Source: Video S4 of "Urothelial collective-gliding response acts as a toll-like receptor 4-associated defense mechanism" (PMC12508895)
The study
The authors image the bladder lining of living, isoflurane-anaesthetised female mice by two-photon microscopy, and test how urothelial cells behave when exposed to bladder cancer cells or bacterial material, and which signalling pathways are involved.

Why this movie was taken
It is part of the examination of ERK signalling in tumor-bearing bladders. The mouse expresses EKAREV-NLS, a nuclear FRET biosensor for ERK activity, so each spot is a cell nucleus. Imaging was done 3 days after MB49 mouse bladder cancer cells were instilled into the bladder, following poly-L-lysine pretreatment. Single panel, intensity-modulated pseudocolor: hue gives the FRET/CFP ratio (printed range 0.75-1.75; warm = higher ERK activity, cool = lower), and brightness gives the CFP signal intensity. Images were taken every 5 min; the printed clock (h:min) runs from 00:00 to 02:25. Scale bar 100 µm.

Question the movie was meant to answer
How is ERK activity distributed among the urothelial cells, and does it show any pattern in space or over time?

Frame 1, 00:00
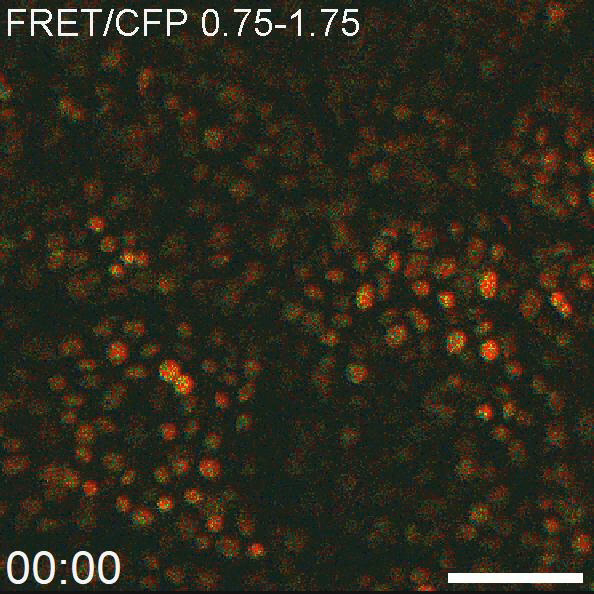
The mouse bladder lining is a thin stratified epithelium in which basal and intermediate cells lie beneath large, often binucleate umbrella cells that seal off the urine. In other epithelia, ERK is switched on by growth-factor receptors such as EGFR. It can stay steady, pulse in single cells, or spread between neighbours when an active cell sheds ligand. EKAREV-NLS reads this out in each nucleus: ERK phosphorylates the sensor, which folds and raises FRET/CFP. The sensor belongs to the host mouse, so these should be mainly host nuclei, in a bladder that received MB49 tumour cells three days earlier. The movie asks whether their ERK activity is uniform, patchy or travelling.

At the start, ERK activity appears high across the lining, with modest cell-to-cell differences and no obvious front or focus. Most readable nuclei sit near the top of the printed ratio range, so a drop in ERK would show but a further rise would largely be hidden. The brighter clusters are not ERK hotspots: brightness is CFP signal, so they probably reflect sensor level or where the undulating epithelium crosses the focal plane, and ratios in dim nuclei are noisy. Most nuclei are small and closely spaced, suggesting mainly sub-umbrella layers; a touching pair could be one binucleate umbrella cell or two neighbours. One frame cannot separate sustained activity from a passing wave, nor attribute it to the tumour without a control.

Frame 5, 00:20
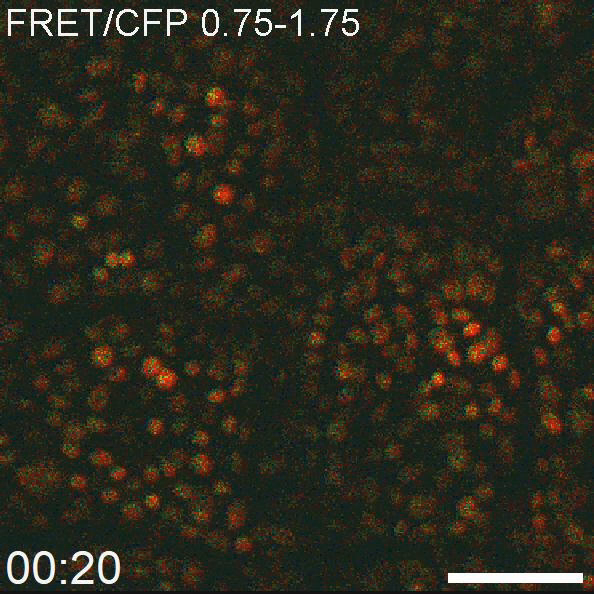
The urothelial cells are moving together while they keep ERK high. In 20 minutes nearly every nucleus that can be followed shifts about 10 µm leftward, roughly 30 µm/h, and neighbours keep their order. The dim branching lanes between groups of nuclei, probably capillaries beneath the epithelium, do not obviously travel with them. That fits a sheet migrating over its bed, although a shift of the whole wall is not yet excluded. The touching pair travels as a unit, as a binucleate cell or two attached neighbours would.

No boundary between high and low FRET/CFP advances from cell to cell. In mouse ear skin, ERK bursts spread at about 1.5 µm/min over some 50 µm [PMC4337632], so a clear one would cross a few cells in this time and should be caught by 5-minute sampling. Brief pulses, or rises above an already high ratio, could still be missed.

Focus also changes: a group of nuclei in the upper left gains CFP signal while those near the right edge fade, and the bright cluster right of centre gives way to a different set. The epithelium is probably tilting slightly through the focal plane, which changes the cells sampled, not their ERK activity.

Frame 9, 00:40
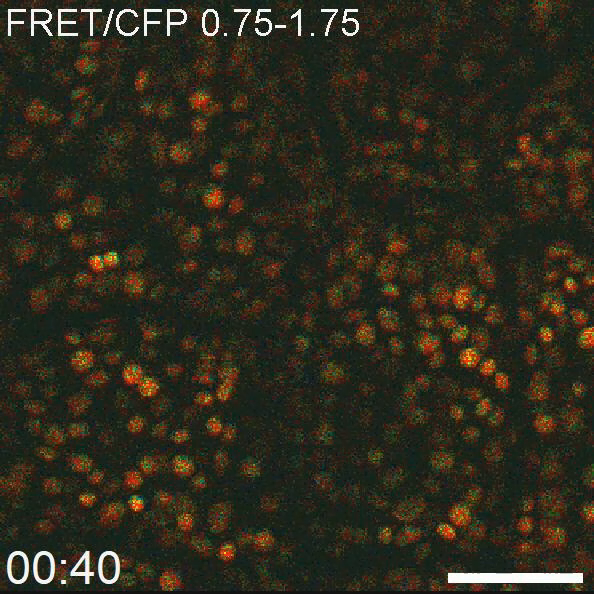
The lining goes on moving leftward as a sheet and keeps its ERK activity high. Nuclei on the left advance about 15 µm in 20 minutes and those at the far right about 6 µm, keeping their neighbours. The branching lanes move only a few micrometres. Cells sliding past a fixed network are probably migrating over the suburothelial capillaries rather than being carried by a stretching wall, and the faster left side suggests that the sheet advances unevenly. The study's companion recordings near MB49 tumours show the same kind of collective migration over stationary vessels.

The ERK pattern does not change with it. Most readable nuclei remain near the top of the FRET/CFP scale. Several, including the lower-left touching pair, look slightly lower at 00:40 than at 00:20, but the differences are within frame-to-frame flicker and follow no front. Neighbours often differ in ratio, which fits cell-by-cell tuning of the pathway, though noise contributes.

Stretch does activate ERK in mouse urothelium when bladder pressure is raised sharply [PMC5112504]. No such rise appears here, but ratios this close to the top of the display leave little room to see one.

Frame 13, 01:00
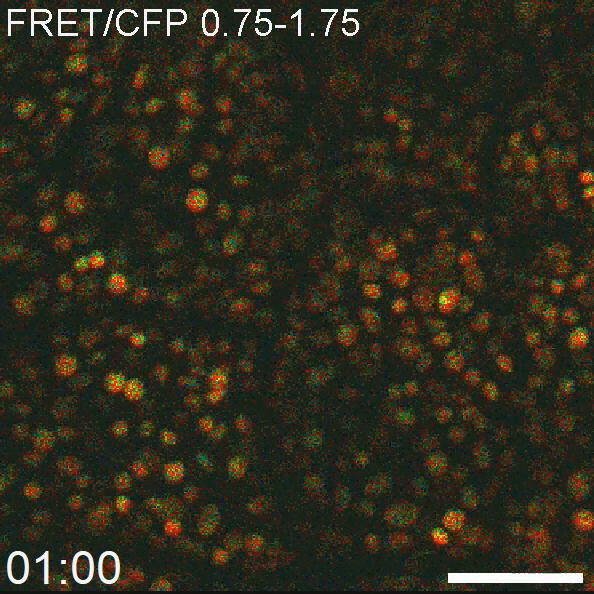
The urothelial sheet keeps migrating with broadly high ERK activity and no travelling front. The best evidence for migration comes from a slender nucleus lying in a dark lane right of centre: it stays within about 3 µm through this interval while round urothelial nuclei around it move about 10 µm left. Slender nuclei along vessels are typical of endothelial cells [PMC5112504], so this is probably a cell of the capillary bed, and the epithelium is sliding past it. Nuclei move about 7-11 µm in 20 minutes, near 30 µm/h, with the far right again slowest. A diagonal row of three nuclei right of centre keeps its order, as expected in a coherent sheet.

A close pair of small nuclei midway up on the left gives the clearest candidate for a local ERK change. One of the two drops in FRET/CFP at 00:55 and 01:00 while several neighbours stay high. That could be one cell easing off ERK, but two samples may also reflect noise or a new focal depth.

Larger oval nuclei enter focus at lower right around 00:50 and then fade, probably from another layer. Their intermediate ratios hint that ERK activity may vary with depth, but they are dim and few.

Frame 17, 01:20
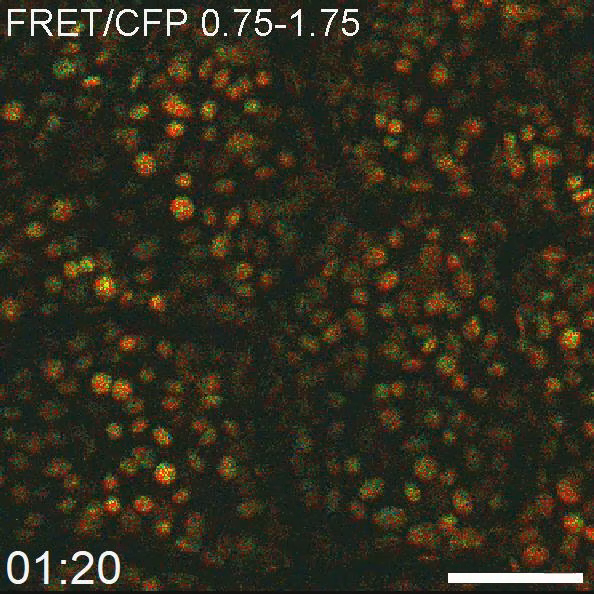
The sheet is still migrating leftward, slightly slower at about 24 µm/h, and still holds broadly high ERK activity. Nuclei move some 7-9 µm left in 20 minutes. The slender lane nucleus, probably endothelial, shifts about 5 µm, so part of this motion is tissue drift and the rest is cells moving over their bed. The small downward component is of the size of that drift.

Many nuclei in the upper right come into focus at 01:20 after being dim at 01:10-01:15, and most read high in FRET/CFP. Because their CFP signal rises together in one step, focus probably returned to that area; this is not an ERK wave arriving.

The small pair on the left no longer supports a lasting ERK drop: the nucleus that fell at 01:00 recovers by 01:05, and a third nucleus beside the pair brightens at 01:15 then fades, favouring noise or focal depth. A different pattern is emerging near the upper left edge. Nuclei there read below the rest of the field from about 01:05, and one larger nucleus is among the lowest few per cent at 01:00, 01:10 and 01:20. Its cell probably has lower ERK activity, or lies in a different layer.

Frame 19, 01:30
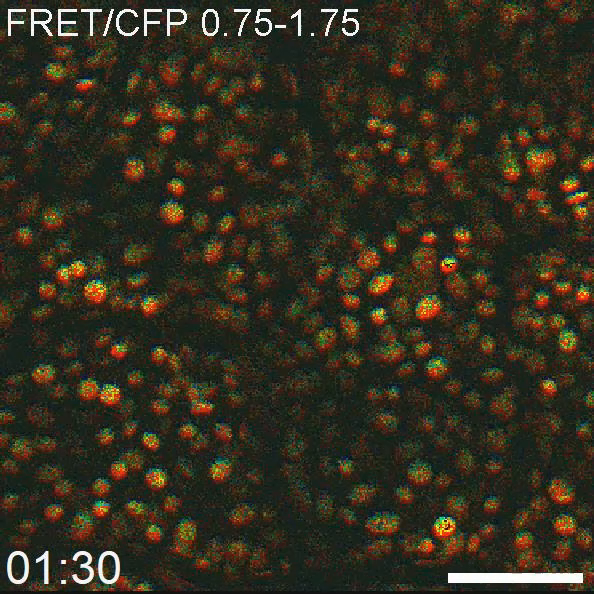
The urothelial cells continue to migrate together, and no change in FRET/CFP passes between them. Left-side nuclei advance about 7 µm in 10 minutes and those at the far right about 3 µm, with some downward drift, and neighbours keep their order.

At 01:30 many nuclei look split, low ratio along the upper edge and high along the lower. This is not ERK activity polarised within cells: a mobile nuclear sensor should mix within seconds, and the split runs the same way in nuclei across the field. The FRET and CFP images are offset from each other. Since the two emissions are normally collected together, an alignment fault is likelier than tissue motion. The field's typical ratio rises slightly in the same step, so that rise should not be read as ERK activation.

The larger nucleus near the upper left edge stays among the lowest few per cent of the field at 01:25 and 01:30, as at 01:20. A cell that holds a low ratio while its neighbours stay high is real support for a stable cell-to-cell difference, though its layer is unknown. Several oval nuclei right of centre gain CFP signal by 01:30 while many at the top dim, which is again a change of focus.

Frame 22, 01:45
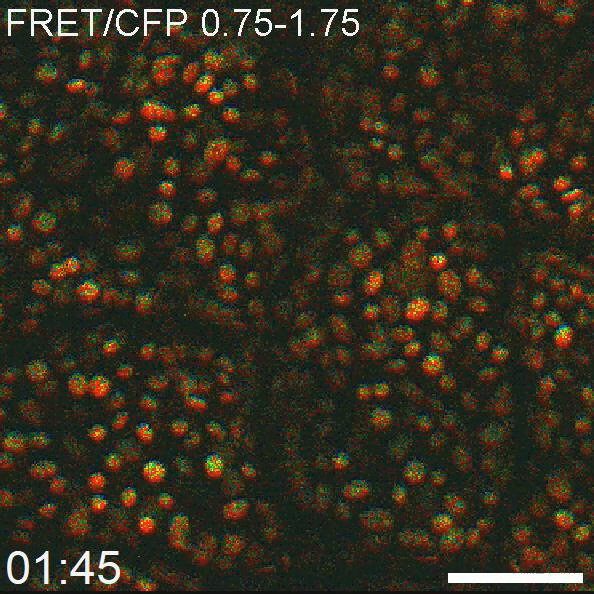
The sheet again migrates leftward with broadly high ERK activity and no travelling front. Most nuclei advance about 5-6 µm in 15 minutes, roughly 21 µm/h, and those at the far right about 3 µm. An upward shift of 2-4 µm is shared across much of the field, largest at lower left, so it is probably tissue drift added to the migration.

The most informative moment is 01:35. The focal plane leaves much of the upper epithelium, and slender nuclei lying along the dark lanes sharpen as round nuclei fade. The one right of centre is within about 5 µm leftward of its place at 00:35, whereas round nuclei beside it have moved about 30 µm. The lanes therefore probably hold vessels or their lining cells just beneath the epithelium, and urothelial cells are crossing over them. The familiar round nuclei return in order by 01:40, so the loss of signal was a focus excursion.

An upper-left cluster reads slightly higher at 01:40 and 01:45 than at 01:30, but by only 0.01-0.02 in ratio, and the whole field rises almost as much. This is not a local ERK response. The larger nucleus at the upper left edge remains unusually low, while residual low-ratio upper edges make differences within nuclei unreliable.

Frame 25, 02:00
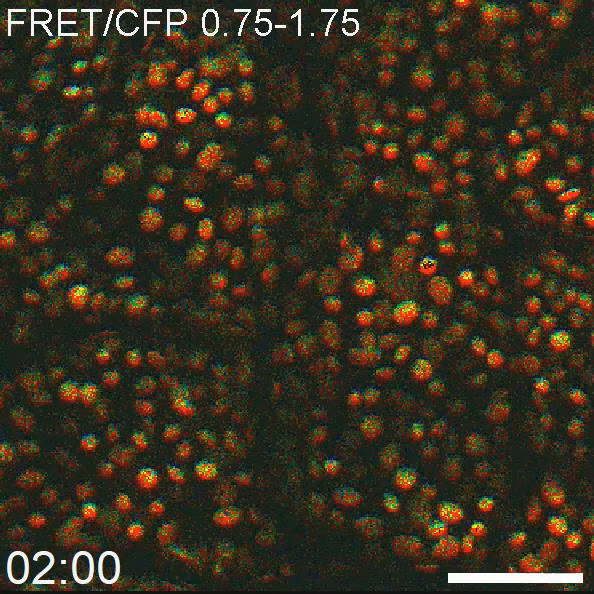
The urothelial sheet moves on at about 21 µm/h and ends this interval as it began, with broadly high ERK activity and no front passing between cells. Left and central nuclei advance about 5-6 µm left and those at the far right about 4 µm, so the sheet now moves more evenly. A downward shift of 2-5 µm reverses the upward one before it, as expected of tissue drift, while the leftward advance persists.

At 01:55 many right-side nuclei dim and a partly different set appears right of centre; by 02:00 the familiar nuclei return in order with stronger CFP signal. The focal plane probably left and re-entered this part of the epithelium. The many upper-right nuclei that come back brighter read mostly high in FRET/CFP, so they reveal sustained activity rather than a new response. The large bright nucleus right of centre varies within its usual scatter. Dark specks inside the brightest nuclei are probably clipped pixels, not low-ERK spots.

Nuclei near the upper left edge continue to read modestly below the rest, about 1.63 against 1.68, and the larger nucleus there stays lowest. This patch is therefore persistent, whether it reflects less ERK activity or a different depth.

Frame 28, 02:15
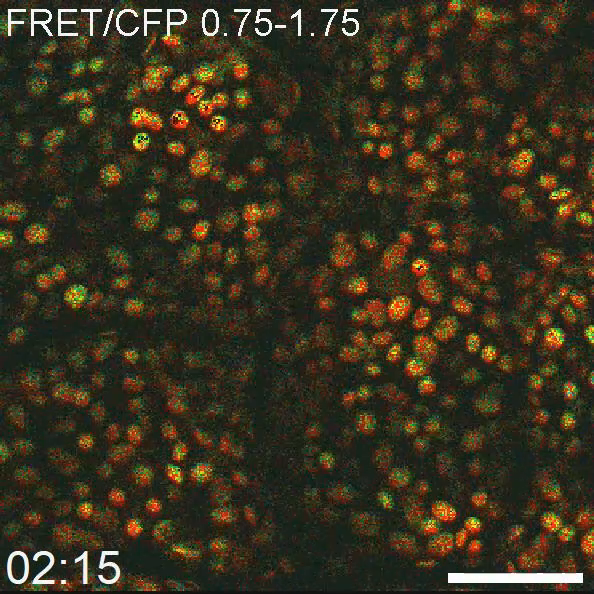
Collective migration is slowing, to roughly 15 µm/h, while ERK activity stays broadly high and no front passes between cells. Left-side nuclei now advance only about 2 µm in 15 minutes and those on the right about 4-5 µm, so the left side, faster earlier, has eased off most. The cause is not visible; crowding ahead, fading guidance cues or the long anaesthesia could each contribute.

By 02:10 most nuclei have largely lost their low-ratio upper edges. High and intermediate pixels now mix across each nucleus, supporting a channel offset over true polarity. The typical ratio falls slightly in the same step, which makes a lining-wide drop in ERK unlikely. A bright nucleus at far left and another below the upper-left cluster also read lower at 02:10 and 02:15, but this shared step and, in the second, clipped pixels prevent reading them as cells easing off ERK.

The loose group near the upper left edge stands out more, at about 1.58-1.60 against 1.66 on the right. Several oval nuclei right of centre gain CFP signal at 02:15 while many at lower left dim, so focus has shifted again. The newly focused nuclei read mostly high, which weakens the earlier hint that ERK varies with depth.

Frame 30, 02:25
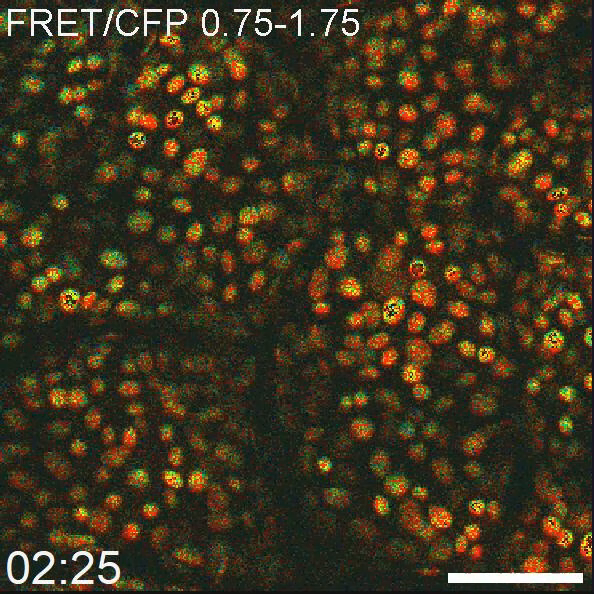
The urothelium ends the movie still migrating, more slowly at about 13 µm/h, with broadly high ERK activity and no front crossing the lining. Most nuclei move 2-3 µm left in these 10 minutes, bringing the sheet's total to about 60 µm past lanes that moved only a few micrometres sideways. High ERK thus accompanies collective movement here, but it stays high as the movement slows. This fits sustained signalling, probably from growth factors reaching many cells. Without a tumour-free control it cannot be attributed to the MB49 cells.

The best sign of spatial pattern is the loose group near the upper left edge, where many nuclei read about 1.58-1.60 from 02:15 through 02:25 while most on the right stay near 1.66. The larger nucleus there has been low since about 01:00, so at least one cell keeps its difference as it migrates; depth could still contribute. The far-left nucleus reads higher by 02:20, so its cell probably had not eased off ERK. The nucleus below the upper-left cluster remains unreadable because of clipped pixels.

Lower-left nuclei gain CFP signal at 02:20 and largely fade by 02:25, when many upper-right nuclei brighten together. This changes which cells are in focus, not their ERK activity.

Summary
The bladder lining seals off urine with umbrella cells above intermediate and basal cells. ERK, activated in other epithelia by receptors such as EGFR, can report growth, stretch or injury cues and is often active in migrating sheets. EKAREV-NLS reports each cell's nuclear ERK activity as FRET/CFP.

Three days after MB49 instillation, the urothelial cells migrate collectively while their ERK activity stays high. Nuclei advance leftward by about 60 µm in 145 minutes, at about 30 µm/h in the first hour and 13-15 µm/h in the last 25 minutes, largely keeping their neighbours. The dark branching lanes, probably suburothelial capillaries, move only 0-8 µm sideways. A slender, probably endothelial nucleus in one lane shifts about 4 µm left between 00:35 and 01:35, when round nuclei beside it move about 30 µm. This rules against whole-wall drift or stretch as the main motion; small vertical shifts and focus losses, as at 01:35 and 01:55, are tissue movement.

Most readable nuclei keep ratios near 1.65-1.69 from 00:00 to 02:25. The slight field-wide rise at 01:30 and fall at 02:10 coincide with a channel offset appearing and disappearing. Nuclei near the upper left edge read lower from about 01:05.

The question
This movie answers partly. ERK activity is broadly high, with a modest cell-to-cell mosaic, visible at 00:00, 00:40, 02:00 and 02:25. No stable hotspot or travelling wave is resolved. ERK bursts in mouse skin spread at about 1.5 µm/min [PMC4337632], slow enough for 5-minute sampling to catch a clear one. However, ratios lie near the top of the 1.75 display range, so rises would be compressed and brief or shallow pulses missed. The clearest spatial pattern is the lower-reading upper-left group, about 1.58-1.63 at 01:05-01:25 and 1.58-1.60 at 02:10-02:25, against about 1.66 elsewhere. One nucleus there stays in the lowest few per cent from 01:00 to 02:20. Depth could contribute. Over time, the typical ratio slips by about 0.04 and the low tail widens, which could be real, bleaching or a changing focus. Without a tumour-free ERK control or visible MB49 cells, the movie cannot show that the tumour raises ERK, or which way the cells move relative to it.

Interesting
1. The sheet migrates without a resolved ERK wave. In cultured kidney epithelium, cells move against the direction of ERK waves; in laser-wounded mouse urothelium, migration at about 10 µm/h survived MEK inhibition but was reduced by the Src-family inhibitor dasatinib [PMC6387119]. In a companion recording of this study, sheet motion of tens of micrometres in 2 hours also nearly stops after dasatinib. High ERK may therefore accompany this migration rather than steer it. I am confident of migration, unsure of ERK's role. MEK inhibition while tracking nuclei against labelled vessels would test it.

2. Migration slows by about half while ERK stays high. Crowding, weaker guidance or long anaesthesia could explain this. I am fairly confident of the slowing, not of its cause. Longer recordings of the sheet's leading region, with drift corrected on the vessels, would help.

3. Lower ratios in the upper-left group could mark a niche with less growth factor or a different cell layer. Confidence is moderate for the difference, low for the cause. Z-stacks with registered channels, followed by phospho-ERK and keratin staining, would separate these.

4. The lower-left touching nuclei stay together as they migrate, yet their shared axis turns by roughly 40° between 00:40 and 02:25. A binucleate cell could be reorienting, or two neighbours could be sheared by uneven movement. Membrane labelling would tell.

